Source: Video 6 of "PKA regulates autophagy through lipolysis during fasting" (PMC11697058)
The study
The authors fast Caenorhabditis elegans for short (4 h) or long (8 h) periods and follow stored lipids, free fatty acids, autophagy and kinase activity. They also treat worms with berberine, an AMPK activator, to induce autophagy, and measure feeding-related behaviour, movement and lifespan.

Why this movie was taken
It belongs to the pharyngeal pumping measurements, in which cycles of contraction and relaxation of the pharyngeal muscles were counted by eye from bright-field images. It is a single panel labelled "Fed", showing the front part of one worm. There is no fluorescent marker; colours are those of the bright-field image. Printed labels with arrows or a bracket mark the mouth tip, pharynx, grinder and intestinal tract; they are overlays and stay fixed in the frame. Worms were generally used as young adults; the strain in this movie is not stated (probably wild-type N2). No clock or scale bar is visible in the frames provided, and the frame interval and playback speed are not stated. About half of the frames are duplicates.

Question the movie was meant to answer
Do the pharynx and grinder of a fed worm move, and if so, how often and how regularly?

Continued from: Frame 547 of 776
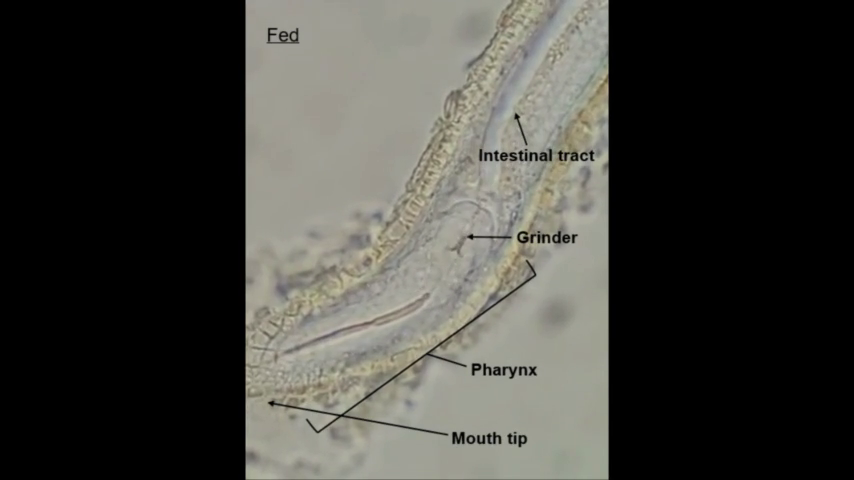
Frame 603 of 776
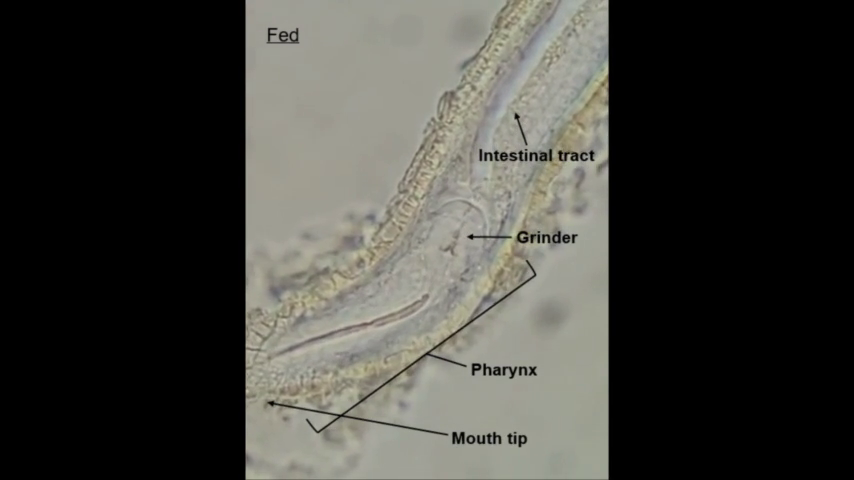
The terminal-bulb muscle contracts again late in this interval and relaxes. The grinder keeps its forked resting shape until about frame 587, then opens into a rounded, many-pointed outline around a pale centre, slightly nearer the gut, and is forked again by about frame 599. The radial filaments probably pulled the plates apart and rotated them as the bulb lumen opened. The whole cycle takes about ten frames. The lumen ahead shows no matching widening, although its rear part tilts by about 3° and swings back.

This pump follows the previous one by about 50 frames, under two seconds if playback is real time at 30 frames per second. The quicker spacing seen in the last interval therefore continues, but it is still slow for a worm on bacteria and suits weak MC drive.

Before the pump the pharynx slides toward the mouth and slowly begins to return. As the bulb contracts, the lumen and then the bulb jump toward the gut and stay there after the grinder relaxes. A persistent shift of the whole organ is not part of a pump, so head muscle probably moves it at the same moment.

Dark spots between grinder and valve persist while the grinder rests, then fade around the contraction. Food may have been cleared, but the bulb's rear border also changes clarity with the shift, so focus could explain it.

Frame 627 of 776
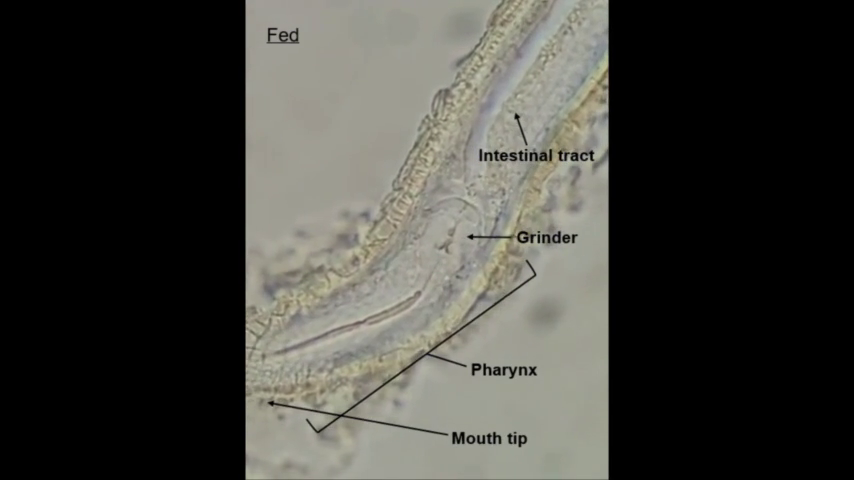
The terminal-bulb muscle rests after the last pump, with no new contraction. The grinder stays forked at every closely spaced moment, so a pump lasting eight or so frames, like the first, would have been caught. The gap in the rear lumen also keeps its width. Pharynx, gut and outside debris shift together, so most of the movement is field drift. The rear end of the lumen moves slightly farther toward the mouth than the bulb does, perhaps from a weak residual head-muscle pull.

Meanwhile a thin line gradually emerges through the isthmus, joining the lumen to the grinder, and persists while the grinder rests. Isthmus peristalsis, in other work, is a brief wave travelling toward the bulb after some pumps. This line neither widens nor travels, so it is probably the closed isthmus lumen's cuticle coming into focus. That weakens my earlier suggestion that a similar line meant the isthmus was opening to pass food. No food visibly crosses the valve.

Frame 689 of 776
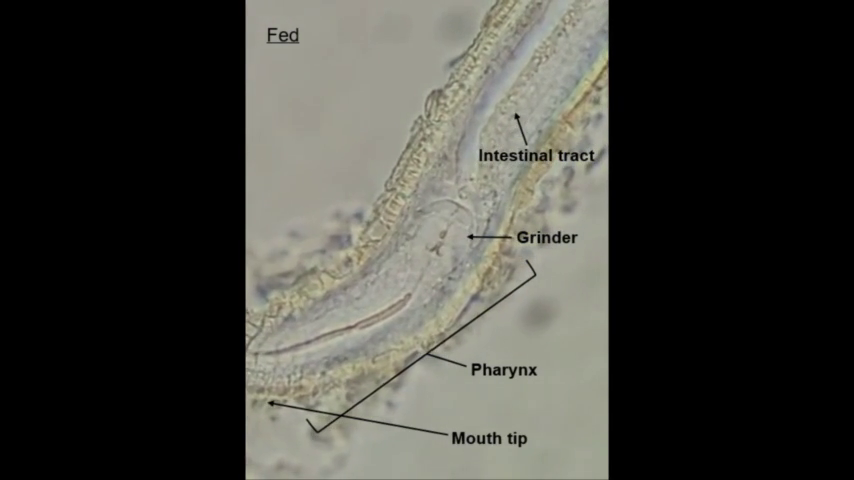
The terminal-bulb muscle contracts once more in the first half of this interval, then relaxes. The grinder goes from its forked rest to the open, many-pointed shape seen in the last pump, slightly nearer the gut, from about frame 647 to 655. Its plates have closed into a narrow, drawn-out fork by frame 657 and then settle into their usual resting form. The contraction takes about ten frames. The fork stays at rest afterward, while bulb, gut and outside debris drift together.

This pump follows the last one by about 58 frames, about two seconds if playback is real time at 30 frames per second. The last three intervals are all roughly 40 to 60 frames, against 90 to 135 earlier, so the pharynx has shifted to a somewhat faster pace. A modest rise in MC or serotonin drive could do this, but nothing here reports either.

The dark spots toward the valve remain, though fainter, after this contraction. They are therefore more likely valve-lining cuticle than food, which weakens my earlier suggestion of clearance. The lumen ahead again shows no clear opening, only a brief tilt of its rear part by about 2°.

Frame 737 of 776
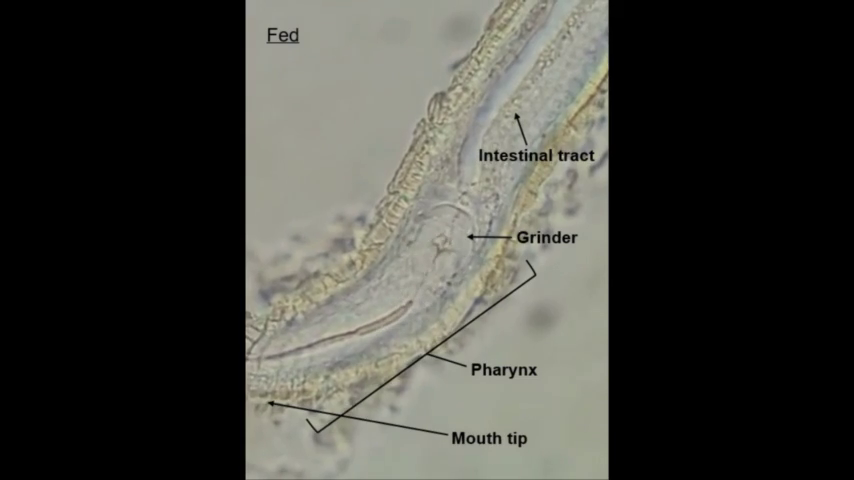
The terminal-bulb muscle rests for most of this interval, then contracts and is still contracted at the end. The grinder stays forked until about frame 727, when its plates shift toward the gut and part around a pale centre. They reach the open, many-pointed outline of the last two pumps within about four frames and are held there through frame 737. The bulb's rear border does not make the same jump, so muscle is moving the plates within the bulb. Quick opening followed by a hold fits the plateau of the muscle action potential, during which calcium entry keeps the filaments shortened; relaxation has not been seen.

This contraction begins about 80 frames after the last one, a little under three seconds at 30 frames per second in real time. The faster spell of the previous pumps has therefore not been sustained, and the spacing is uneven. Repeated but slow pumping is still consistent with weak MC drive.

The isthmus line is visible at rest, joins the grinder at onset, then fades without visible widening, so it shows no food transport. The lumen ahead again does not clearly open, though its rear part tilts slightly as in earlier pumps.

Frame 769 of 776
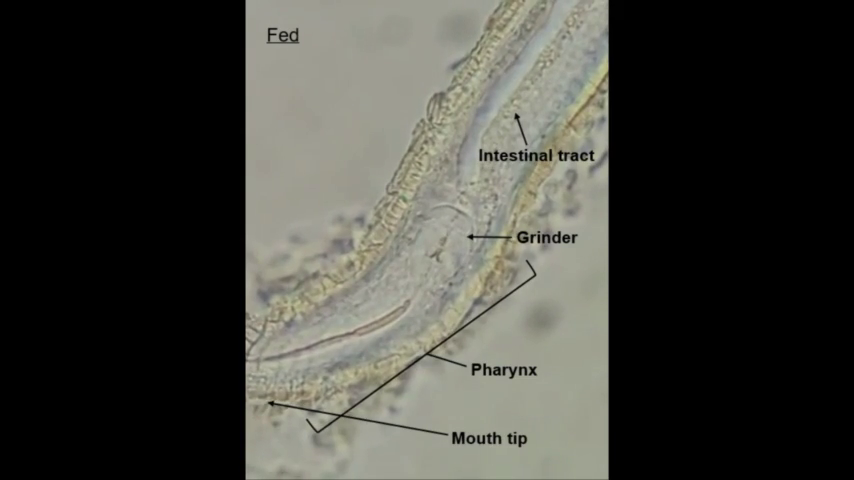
The terminal-bulb muscle relaxes at the start of this interval, completing the pump that was under way. Within about five frames the spread grinder plates close and swing back toward the mouth into their forked resting shape, while the gut and debris outside the worm barely move. The quick return fits repolarisation, probably through EXP-2, ending calcium entry. The plates then hold still, with no further pump.

With the movie nearly over, the grinder has contracted nine times, with onsets roughly 40 to 135 frames apart and about 83 on average. If playback is real time at 30 frames per second, that is about 21 pumps per minute, against roughly 200 for wild-type worms on food and 32 to 66 for *eat-2* mutants, which lack normal MC signalling (PMC6499512). Weak MC drive still fits, but no neuron is seen here. The muscle is unlikely to be pacing itself alone, because in other work silencing the nervous system abolishes pumping (PMC4791602).

The dark spots toward the valve are visible again at rest without travelling, supporting cuticle rather than food. The front lumen shows no clear opening, so ingestion remains unshown.

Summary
The worm's pharynx works as an excitable muscle pump. In other work, calcium-driven action potentials shorten its radial filaments, opening the lumen and rotating the grinder, and repolarisation returns both to rest. Here the terminal bulb contracts nine times, with onsets near frames 65, 199, 313, 405, 497, 539, 589, 647 and 728. Each time the grinder plates change shape and in most pumps clearly shift toward the gut, stay there for about six to ten frames, and return to a fork. The onsets are 134, 114, 92, 92, 42, 50, 58 and about 81 frames apart, so pumping is slow at first, quickens midway and slackens near the end.

Meanwhile the pharynx bends at the isthmus. The lumen axis and the line from its rear end to the grinder lie nearly in line at frame 57, differ by about 32° at frame 257 and by about 45° near frame 527. The organ also slides back and forth along the body several times, while debris outside stays put. Food passage is never seen.

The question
The grinder of this fed worm moves: nine full cycles in 776 frames, at uneven intervals averaging 83 frames. That would be one about every 2.8 seconds, or 21 per minute, if playback is 30 frames per second in real time, which is not stated. The pharynx ahead of the bulb changes posture and its rear lumen tilts briefly in most of the later pumps, but it shows no clear opening.

The companion movie of a fasted worm shows about twenty grinder cycles in 788 frames, each lasting only about two to four frames. The fed worm therefore pumps less often and holds each contraction longer in these two files. Because contractions and intervals differ by a similar factor, a difference in playback speed could explain most of this. With one worm in each movie, no effect of feeding can be concluded.

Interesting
1. The grinder cycles without visible opening of the front lumen, yet the rear lumen tilts by about 2 to 5° in six of the last seven pumps and swings back as the bulb relaxes. The bulb may tug the isthmus, or the front muscle may contract with an opening hidden by focus or size. Confidence is high for the tilt, low for true uncoupling. High-speed imaging in several focal planes, or calcium imaging of both muscles, would test it.

2. The pump is slow despite the "Fed" label. On food, wild-type worms pump about 200 times per minute (PMC6499512), and worms in clean medium almost not at all (PMC5296638). Contractions of about 0.2 to 0.3 s at 30 frames per second would also exceed the 0.08 to 0.12 s found elsewhere (PMC5296638, PMC4585839). Weak MC and M3 input away from food is a guess, and slowed playback is a rival. Confidence is moderate for slow pumping, low for the cause. Time-stamped recordings on and off bacteria, with serotonin and with *eat-2* and *avr-15* mutants, would help.

3. Slides of the pharynx toward the mouth begin as the grinder contracts or relaxes around frames 319, 411 and 545, and a jump toward the gut accompanies the pump near 589. Head muscle and pharynx may be active together; chance or passive recoil are alternatives. In other work, silencing body-wall muscle inhibits pumping (PMC5760098), and here the nearly still fed worm pumps less often than the vigorously bending fasted one. Confidence is high for the slides, low for a link. Calcium imaging of both muscles, with dead mounted worms as controls, would separate these.

